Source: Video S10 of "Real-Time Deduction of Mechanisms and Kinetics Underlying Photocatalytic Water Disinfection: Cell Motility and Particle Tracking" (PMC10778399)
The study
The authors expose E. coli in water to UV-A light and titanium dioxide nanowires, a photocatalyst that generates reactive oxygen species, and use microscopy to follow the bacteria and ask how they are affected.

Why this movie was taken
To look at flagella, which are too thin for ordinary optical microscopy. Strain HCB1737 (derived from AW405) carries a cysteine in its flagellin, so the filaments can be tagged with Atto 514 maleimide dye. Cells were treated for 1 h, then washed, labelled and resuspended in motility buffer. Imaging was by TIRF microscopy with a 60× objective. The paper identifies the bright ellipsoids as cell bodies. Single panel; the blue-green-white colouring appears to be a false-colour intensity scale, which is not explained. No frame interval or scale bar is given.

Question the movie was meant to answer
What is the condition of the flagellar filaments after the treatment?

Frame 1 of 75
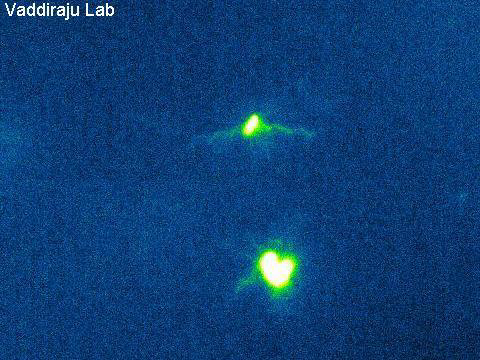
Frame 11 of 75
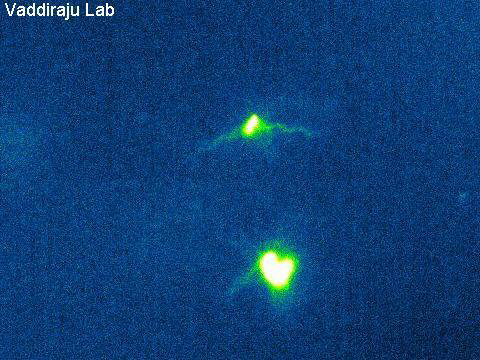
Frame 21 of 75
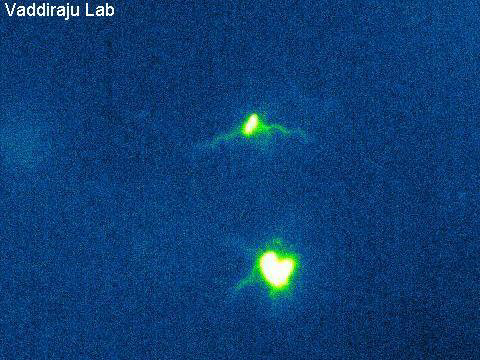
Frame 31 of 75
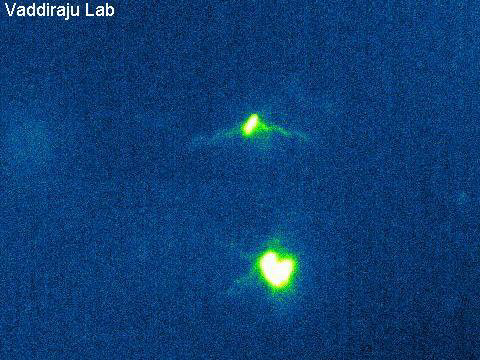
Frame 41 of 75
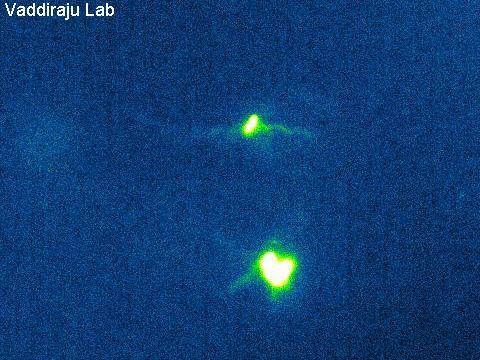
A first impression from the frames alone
Filaments swing freely at their roots but never roll: the bend is free while the twist is locked. In the frames, both filaments change slope repeatedly and reverse, while their waves keep about the same distances from the body. Established: the hook bends easily, and a turning helix would make its waves travel along the filament. Inference: the filament and hook are mechanically intact but rotation about the filament axis is blocked, either by a stalled motor or by contact near the root. A completely unpowered, freely turning rotor might be expected to drift in phase, so the steady phase suggests holding rather than only lost power. If the treatment causes this, it acts upstream of flagellin. Adhesion, handling and excitation light are equally open.

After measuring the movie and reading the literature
Stopped bacterial flagella swing but do not roll
On one stuck, treated E. coli cell, two flagella (2 of 2 measurable on that cell) flop about at their roots yet do not turn about their own long axes, so something near the root, either the motor or contact with the glass, is holding them; what holds them, and whether the treatment caused it, is untested.

A bacterial flagellum is a stiff corkscrew joined by a soft hook to a rotary motor. If the motor runs, waves travel along the corkscrew. If the motor is dead and its rotor loose, thermal motion should turn the corkscrew at random. If the rotor is held, the waves stay put.

What cannot be tested comes first. None of the four other movies opened shows labelled filaments in the frames viewed, so there is no untreated control. The root is hidden by the body's glare. Frame interval and exposure are not given.

What is seen, on two of two long filaments of one cell: both swing through more than 20 degrees, independently, while the body stays still. At least 95% of their shape change is one nearly linear mode pivoting at or under the body edge: stiff rods on a hinge, not glued down along their length. Their waves, 21 pixels long, keep their places for all 75 frames, within 1.5 and 2 pixels in 5-frame averages. The tracker recovers drift and random roll in synthetic filaments with the same noise, and rotation within an exposure would erase the waves. The lower cell does not replicate this cleanly: of its two traceable filaments one is ambiguous and one is unstable or too faint.

The first reader's inference that a free rotor would drift can be tested without the frame interval. Drag theory makes axial roll at least 180 times faster than the swing. Walks at that rate never match the data on either filament. If the ratio were only 50 the right filament would still exclude free roll, but the left would not (p = 0.06). Restraint of roll is thus strong for one filament and moderate for the other.

The swing amplitude suggests a soft hinge, 1.7-3.0e-26 N m2, below the published relaxed hook and far below a twisted one. This argues against a motor pulling hard at stall, but it rests on about six to nine independent samples and assumes thermal driving.

What holds the rotor is open: a locked motor and contact at the root fit equally. The paper ascribes motility loss to loss of proton-motive force. In other E. coli work de-energised motors shed stators and turn freely; other reports disagree, and an inactivated motor is said to be either locked or declutched. The paper reports only intact, attached filaments; Figure 3 and the supplement show no motion. Treatment, handling, dye and excitation light remain equal candidates.

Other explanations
(a) Freely turning, stator-free rotor: predicted by PMC9426426, where azide-treated E. coli motors lose stators in minutes and then show rotational Brownian motion; disputed in review PMC8076557. Against: stationary waves. About 7% for the right filament, 15-20% for the left.
(b) Rotation aliased by the frame rate: needs strobed light and an exact frame multiple in two motors; continuous exposure would erase the waves. About 2%.
(c) Whole filament stuck to glass: against, it swings over 20 deg as a rigid rod. About 2%. Contact confined to the root is NOT excluded and rivals the locked motor equally (about 45%).
(d) Tracker or detrending artefact: against, synthetic controls, a separate intensity kymograph, and stability to fit range. About 2%.
(e) Energised motor stalled at full torque: against, hinge far softer than twisted hooks, body still; the stiffness estimate is rough. About 7%, inside the locked-motor share.
(f) Swing is a rotor turning about an axis normal to the image: possible geometry, but an isotropic hook would then leave roll free too. About 5%.
(g) Non-thermal driving, for example flow: a blob drifts steadily rightwards, but the two filaments swing without common motion. Possible contribution, unmeasured.
(h) Handling, dye or excitation light stopped the motor: concerns cause, fully open.

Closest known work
Nearest: PMC5339722 (opened), magnetic tweezers on E. coli motors: states that after inactivation 'the motor may be locked or declutched'. Same question; not resolved there, and beads rather than filaments.
PMC9426426 (opened): de-energised E. coli motors lose stators and the bead turns by Brownian motion; opposite of this cell.
PMC9133114 (opened): E. coli hook bending stiffness from fluctuations; same logic for the swing; powered motors with beads, no roll lock.
PMC8076557 (opened): review; reports on stator loss after PMF collapse disagree; light-induced photodamage can be read from motor speed.
PMC9198570 (opened): R. sphaeroides motor is locked, not freely turning, during a signalled stop; another organism.
Left as new: swing and roll read together from intact labelled filaments on one treated cell.

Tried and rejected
Replication on the lower cell: tried, fails as a clean test (lower-left ambiguous, upper-left unstable or too faint; a first script failed). Out-of-focus blob as a clock: drifts about 70 px steadily, so flow and diffusion cannot be told apart. Body orientation (SD 5.6 deg) comes from a saturated spot and was not relied on. Low drag ratios: at 25 or less the left filament no longer excludes free roll, and at 10 the right gives p = 0.025. Nine literature searches returned no labelled-filament measurement of roll in stopped cells among the listed openings; not exhaustive.

